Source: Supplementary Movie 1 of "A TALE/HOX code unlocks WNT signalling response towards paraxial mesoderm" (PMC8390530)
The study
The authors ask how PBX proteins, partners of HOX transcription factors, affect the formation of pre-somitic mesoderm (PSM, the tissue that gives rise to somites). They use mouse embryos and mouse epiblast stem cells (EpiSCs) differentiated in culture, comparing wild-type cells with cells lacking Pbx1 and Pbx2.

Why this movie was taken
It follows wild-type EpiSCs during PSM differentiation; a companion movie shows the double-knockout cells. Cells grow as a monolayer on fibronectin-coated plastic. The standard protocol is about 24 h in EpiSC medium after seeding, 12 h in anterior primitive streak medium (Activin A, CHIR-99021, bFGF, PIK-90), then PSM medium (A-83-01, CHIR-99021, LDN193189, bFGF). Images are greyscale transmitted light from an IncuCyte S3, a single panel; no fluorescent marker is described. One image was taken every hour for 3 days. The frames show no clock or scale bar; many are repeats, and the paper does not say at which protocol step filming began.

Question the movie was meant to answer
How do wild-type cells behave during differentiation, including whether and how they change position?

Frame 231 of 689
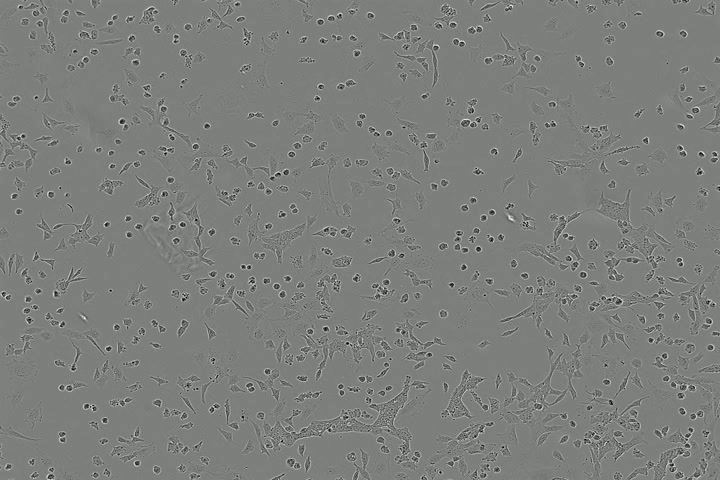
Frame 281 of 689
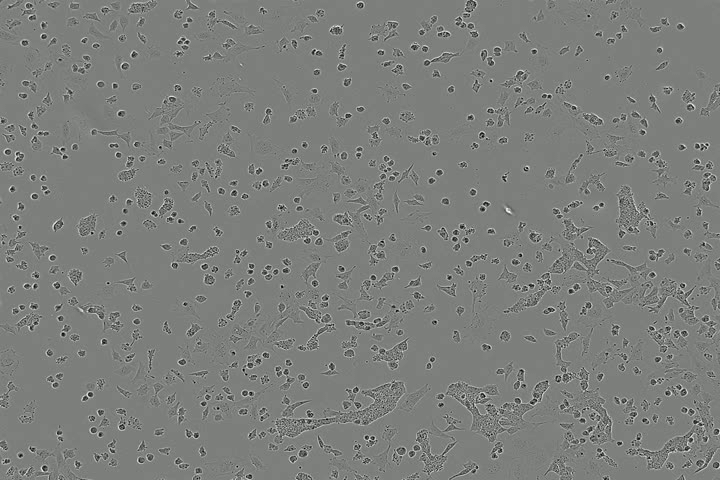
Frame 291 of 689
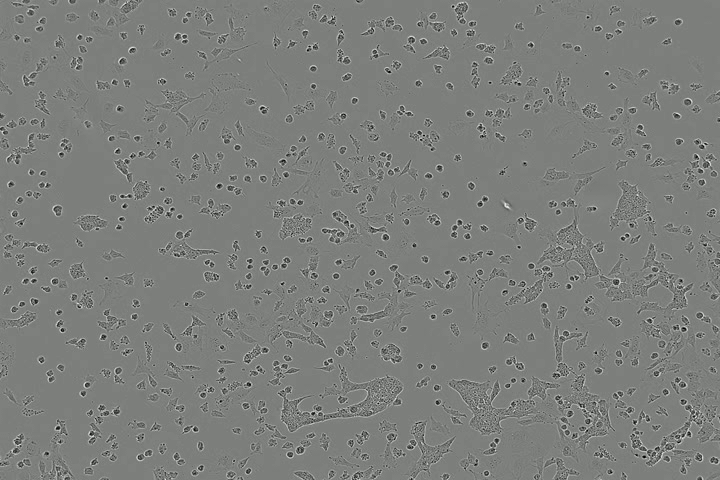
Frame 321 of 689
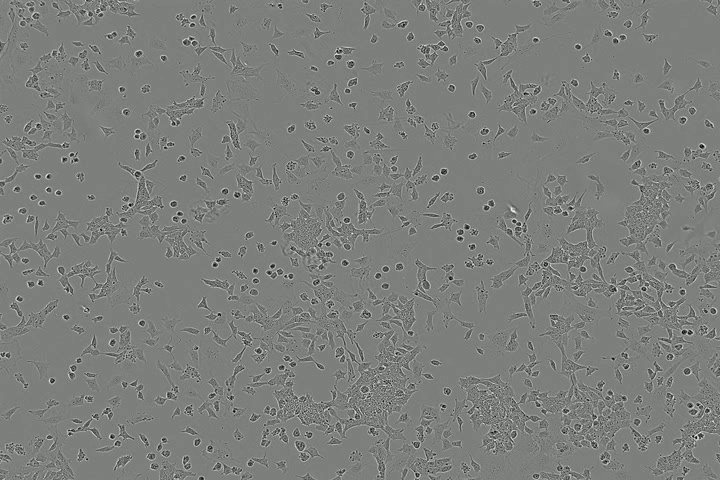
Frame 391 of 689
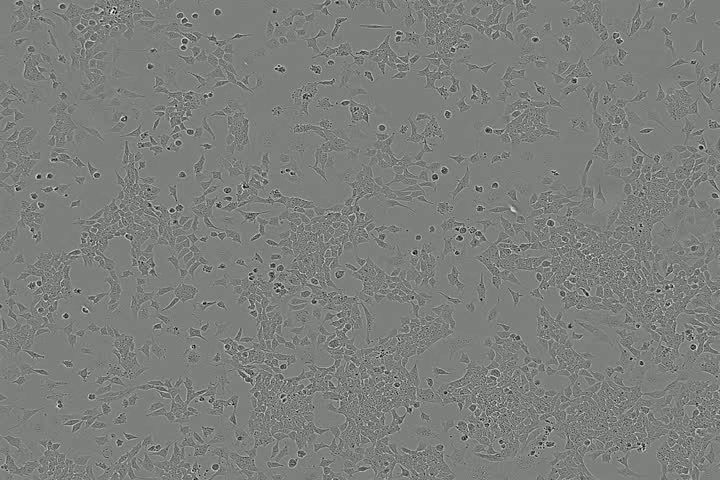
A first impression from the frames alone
Colonies loosen together across the culture, with no lasting scatter afterwards. Frames: at 309 the islands still have smooth, tense edges; by 321 their borders are ragged, single cells can be resolved, and angular or spindle-shaped cells appear everywhere. The earlier notes place the step between two successive images, about 12 h after an earlier sudden rounding. The cells then form a connected layer again. Knowledge: a swap from primitive streak to PSM medium removes Activin and the PI3K inhibitor and adds TGF-beta and BMP receptor blockers. Inference: restored PI3K signalling could promote protrusion and spreading within an hour, so this fast response may be a cytoskeletal effect of drug removal and not a transcriptional epithelial-to-mesenchymal transition. The medium swap itself is not marked in the movie.

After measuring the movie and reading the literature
Stem cells flatten together after likely medium change
Between two successive pictures, taken nominally an hour apart, dark rounded cells become fewer all over the dish at the likely time of a medium change, in both normal and Pbx-mutant cells; the later spread of normal cells only is already in the paper.

The cause proposed by the first reader, restored PI3K signalling, cannot be tested on these files: there is no mock swap, no single-drug removal, no transcription block and no log. What can be tested is whether the cells change together, and whether PBX is needed.

Each image is held for about ten frames, so the event lies between images 31 and 32. In wild type, dark round cells fall from 586 to 375, the largest fall of 46 intervals with two detectors, in 12 of 12 tiles, and the fall lasts. Close-ups show islands losing a smooth bright rim and single cells becoming visible. But my outline measures show no step at this point, so 'ragged borders' remains a judgement by eye, and spindle-shaped cells were present much earlier.

In the Pbx-DKO movie the largest one-image fall comes at the same interval, 311 to 188, in 11 of 12 tiles. This is weaker evidence than in wild type: the DKO count is noisy, rebounds at once, and has larger sustained falls later. Still, coincidence of the largest fall in both movies points to a shared outside trigger. An opposite step, small after contrast correction, comes 12 images earlier, which fits the 12 h streak step. I infer a swap to PSM medium. Against this, the stage jump at the first step in wild type is missing at the second, and another jump at 28-29 has no place in the scheme.

Flattening is the likeliest change but not the only one. Small isolated objects drop by 26 and 32, and angular ones rise by only 4 in each movie, so washing off of loose cells may contribute. Covered area rises 8% and 5%, hardly more than at comparable intervals.

Since DKO cells have little Msgn1 or Snai1 yet share the step, a PBX-driven EMT is an unlikely cause. PI3K release stays one option among several: other drugs and medium freshness change too, and wild-type rounding built up slowly.

Later the genotypes part. Wild type covers 93% by image 52 as a connected layer, DKO 54% as islands with smoothing outlines; unequal starting density confounds cover. This later difference is the paper's own claim.

The early shared step is not in the text or figures I opened; Supplementary Fig. 6b was unavailable. It is probably an ordinary response to medium change, in one movie per genotype. Its use is a caution: early shape change here should not be read as PBX-dependent migration.

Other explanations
1. Fresh medium, pH, temperature or growth-factor renewal rather than any drug (about 35% as the cause within the swap). Against: the presumed first swap did not lower round-cell number in either movie, but it used another medium, so it is no true mock.
2. Loose round cells washed off (about 25% as the main cause). For: small objects drop by 26 (WT) and 32 (DKO) while angular ones rise by only 4 each; WT lost cells persistently. Against: covered area does not fall, islands visibly change texture and angular cells appear where round ones were, and the first presumed swap removed none.
3. PBX/MSGN1-driven EMT for the fast step (about 7%); likely for the later spread. Against: DKO has the fall too.
4. Focus, contrast cycle or compression (about 3% for WT, perhaps 10% for DKO, whose counts are noisy). Against: survives contrast normalisation and all five detector settings.

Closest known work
Nearest opened: PMC8390530 (source, passages): same movies; reports WT dispersal against DKO accumulation. Left as new: only the synchronous early fall in round cells seen in both genotypes.
PMC13120680 (opened, keyword passages; no PIK or PI3K hit): human cells through APS and paraxial steps, cadherins in fixed cells at 24-48 h; similar sequence of media, no fast shape change found there.
PMC3071786 (opened, passages): PI3K inhibitor LY294002 lowers SNAI2 and TBX6 in the chick streak; same pathway and stage, but gene readout in embryos.
PMC7695707 (abstract only): beta-Pix and protrusions in mouse mesoderm; no drug release.
PMC3817791 (abstract only): Rac drives lamellipodia. That PI3K activity promotes protrusion quickly is general knowledge, not tested here.

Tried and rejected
Outline tortuosity, solidity, protrusions and rim halo: no loosening step at 31-32. Conversion of isolated round cells to angular cells: gain of only 4 in each movie. Registration for swap marks: jumps at 1-3, 19-20 (WT only), 28-29 and 53-55, none at 31-32; the 28-29 jump, in both movies, has no match in the 12 h scheme. Missed scan: not supported by phase of the 4-image cycle. Searches for fast spreading after PI3K release in EpiSC or PSM protocols: none found.

